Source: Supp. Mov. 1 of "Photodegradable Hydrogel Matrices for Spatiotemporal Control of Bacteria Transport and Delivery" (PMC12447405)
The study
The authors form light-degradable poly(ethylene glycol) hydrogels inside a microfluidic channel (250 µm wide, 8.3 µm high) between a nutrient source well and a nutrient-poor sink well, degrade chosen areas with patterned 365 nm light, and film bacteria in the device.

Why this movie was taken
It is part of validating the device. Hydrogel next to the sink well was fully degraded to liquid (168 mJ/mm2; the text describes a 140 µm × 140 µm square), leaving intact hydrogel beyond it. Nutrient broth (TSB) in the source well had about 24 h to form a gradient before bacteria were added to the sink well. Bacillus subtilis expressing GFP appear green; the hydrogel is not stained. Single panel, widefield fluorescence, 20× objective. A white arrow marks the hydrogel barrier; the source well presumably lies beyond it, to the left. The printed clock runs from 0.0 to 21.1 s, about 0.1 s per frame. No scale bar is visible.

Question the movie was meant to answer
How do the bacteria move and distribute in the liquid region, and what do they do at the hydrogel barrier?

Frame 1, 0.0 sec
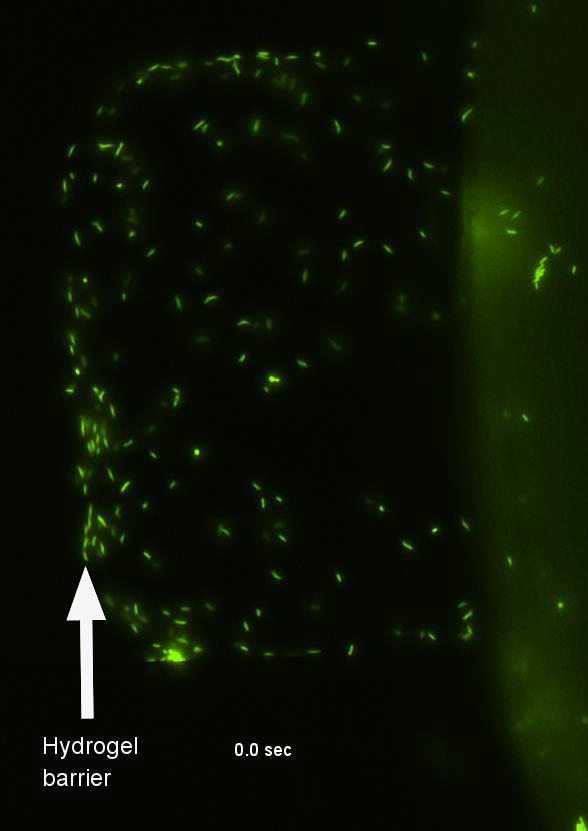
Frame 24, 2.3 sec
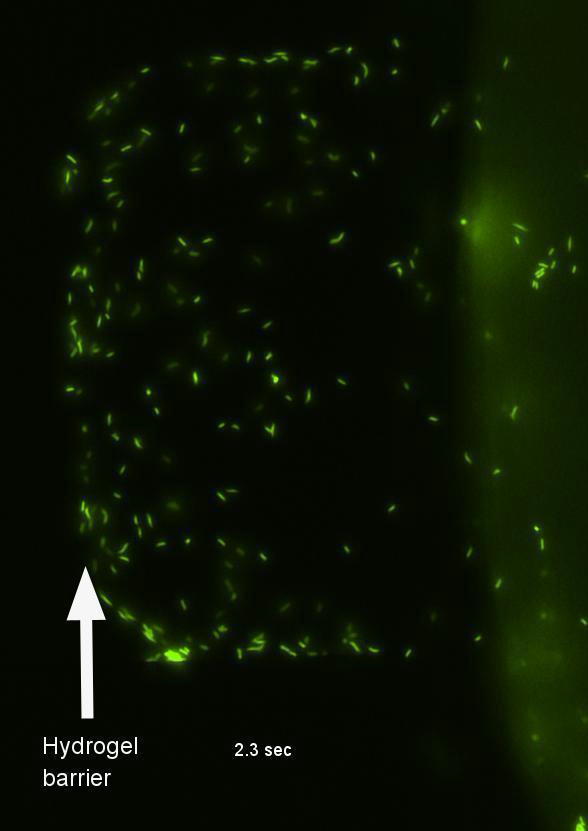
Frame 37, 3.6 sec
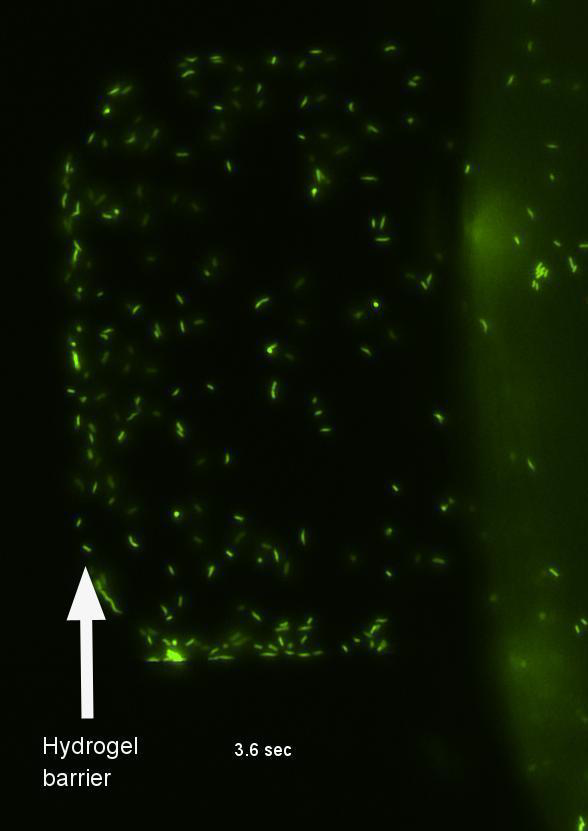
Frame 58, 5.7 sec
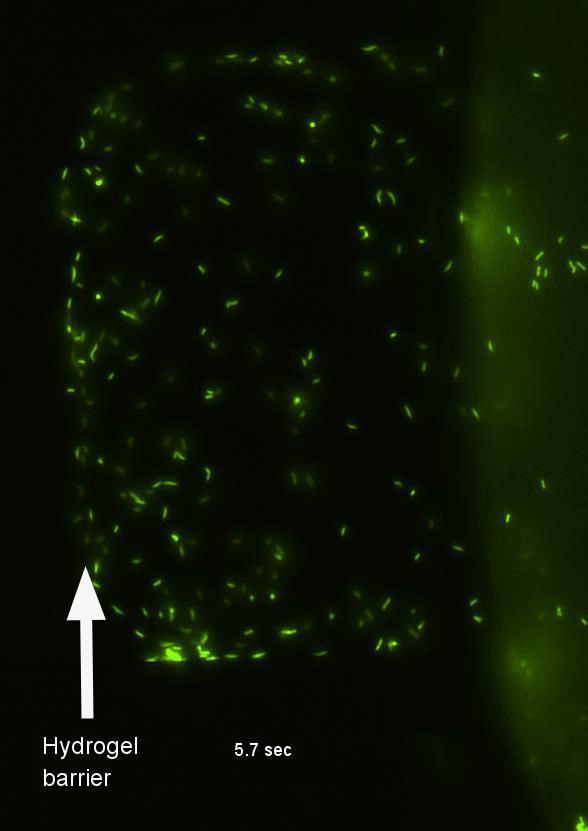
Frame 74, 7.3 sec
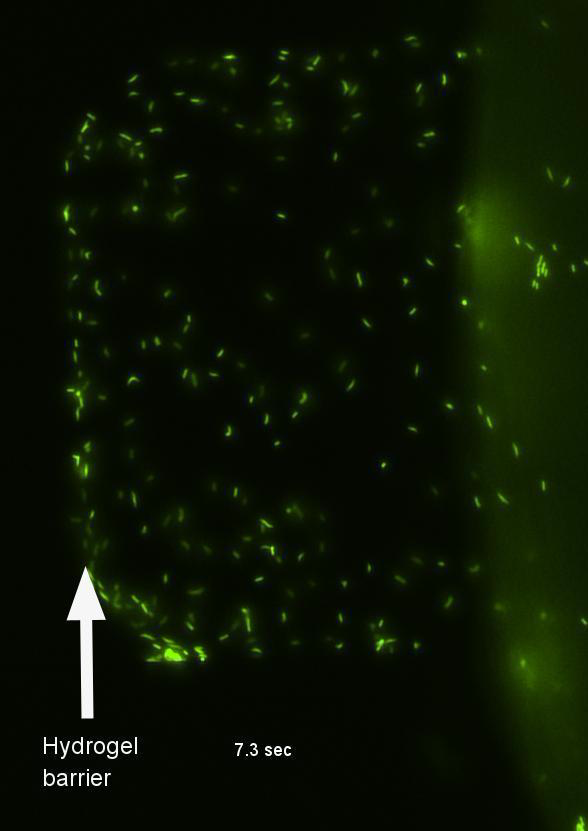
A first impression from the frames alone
Persistent gelward bias that fades toward the gel while the population grows. Seen (tracking in the notes): about seven in ten fast interior runs point gelward throughout, about 180 mid-region crossings go gelward against about 95 sinkward, and detected cells rise from about 143 to 188 in 21 s, too fast for growth. The bias is strongest near the sink and nearly gone close to the gel. Inference: this profile fits motile cells filling a dead-end compartment. Chemotaxis to TSB could add to it but is not needed. If the movie stands for gradient sensing, filling is a confound that must be removed.

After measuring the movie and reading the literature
Swimming bacteria turn less when heading gelward
In one 21-second movie, bacteria swim into a small liquid pocket and drift toward the gel on its food side, and they turn back more often when heading away from the gel, which suggests they sense a gradient as well as fill the space; this movie has no control to prove it.

No movie without the gradient, with it reversed, or with a chemotaxis mutant is available, so what drives the gelward bias cannot be proved here. Everything below comes from one 21 s movie.

The first reader's observation holds. Detected cells rise from 172 to 228 with steady brightness, too fast for division. Crossings are 117 gelward to 30 sinkward at the mouth and 183 to 138 near the gel. At the mouth, net entry of 87 roughly matches the light-scaled rise of 82. Deeper in, net crossings exceed the rise by about 25-45 cells; lost returning tracks and crowding probably explain this, but that is inference.

The inference was that passive filling suffices. Filling is real, but one measurement does not fit it. In the pocket's interior I counted 57 turns in 1380 sinkward frames and 17 in 4234 gelward frames, with sideways headings equal and between. The tenfold contrast holds in both halves of the movie, at two thresholds and away from the walls, and among cells already on long runs. If every lost gelward track hid a turn and no sinkward one did, about 2.4-fold remains. Three simulated passive fillings gave 0.9 to 1.9-fold. Density is also about twice as high near the gel as near the sink while net flux is gelward, though it is flat between; passive filling gave the opposite slope.

Several results count against my reading. The simulated gradient sensor matched crossings at the mouth (82% gelward; real 80%) but not inside (84 and 73%; real 63 and 57%), where passive runs fit better. It did not raise density at the gel. The models filled two to three times faster than the real pocket. Direct reversals gave only about threefold per frame, with a sideways imbalance as large. Among 29 cells seen heading both ways, gelward was longer in 17. Straight newcomers mixed with tumbly residents could explain part of the contrast, and I did not test mixtures beyond fivefold.

I therefore put gradient sensing on top of filling at about 75%. The cue is untested. The paper's PBS control, about 139 against 3 cells, favours TSB, but TSB may also sustain motility.

Nothing repeats this: Movie 2 has 9 gelward and 2 sinkward tracks; Movie 3 has 78 and 104, no net bias, under different conditions. The paper already reports gelward migration (Figs 3, 6A), and longer up-gradient runs are known (PMC8175578). What is added is small: the filling objection needs controls, but filling alone probably does not account for this movie.

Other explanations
1. Passive filling by one kind of swimmer, alone: about 5%. For: count rise, mouth balance, interior crossing fractions match. Against: turn contrast of 17/4234 vs 57/1380 frames; density not falling gelward. Loading density (OD 0.01 diluted 1:20) would give far fewer than 170 cells by equilibration, on rough textbook OD conversion; growth in the well or settling not excluded.
2. Filling by a mixed population, straight newcomers gelward and tumbly residents: about 12%. For: gives heading-dependent turning without sensing (1.9x in simulation, 5x mix), within reach of the 2.4x worst-case bound; same-cell test inconclusive (17 of 29); sinkward straight runs slower (6.6 vs 8.0 px/frame). Against: contrast survives selecting long runs; simulated density profile is wrong.
3. Inflow: about 3%. For: the same speed difference. Against: 23 slow objects drift +0.09 +/- 0.14 px/frame (some may be stuck); the text says beads did not accumulate.
4. Tracking bias as the whole effect: about 3%. Loss differs 2x, turning 10x, but may account for the interior flux excess.
5. Sensing of oxygen, pH or light rather than TSB: not separable here; contained within the 75% for gradient sensing.
6. Growth: excluded for a 32% rise in 21 s.

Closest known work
Nearest, opened in passages: PMC8175578. 3D tracking in linear gradients; run durations longer up than down, and run durations used to separate chemotactic from diffusive drift. Same logic; the passages I read cover E. coli and Caulobacter.
PMC12447405 (source, opened): same experiment, net gelward migration and PBS control; no heading-resolved turning.
PMC13078776 (passages opened): E. coli in lanes, chemotaxis carried by sidewall swimmers; here the turn contrast is in the central region.
PMC2857857 (passages opened): apparent responses by non-chemotactic mutants in plug assays; supports the reader's call for controls.
PMC5516866 (passages opened): B. subtilis aerotaxis with modelled tumble control.
PMC4726332, PMC340952: abstract only.
Left as new: only the measured turn contrast and fluxes for this one gel-pocket movie.

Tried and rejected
First simulation used instantaneous tumbles that broke the tracker and hid turns even in the chemotactic case; discarded and replaced. Reversal counts at 12, 20 and 30 px: 65/53, 41/34, 26/25 sink-to-gel/gel-to-sink, y 59/81, 32/53, 18/40; not discriminating. Same-cell comparison: 17 of 29, inconclusive. Slow-track drift first n=6 (+0.17 +/- 0.25), then n=23. The simulations were not fitted to the real density or growth, one seed each.

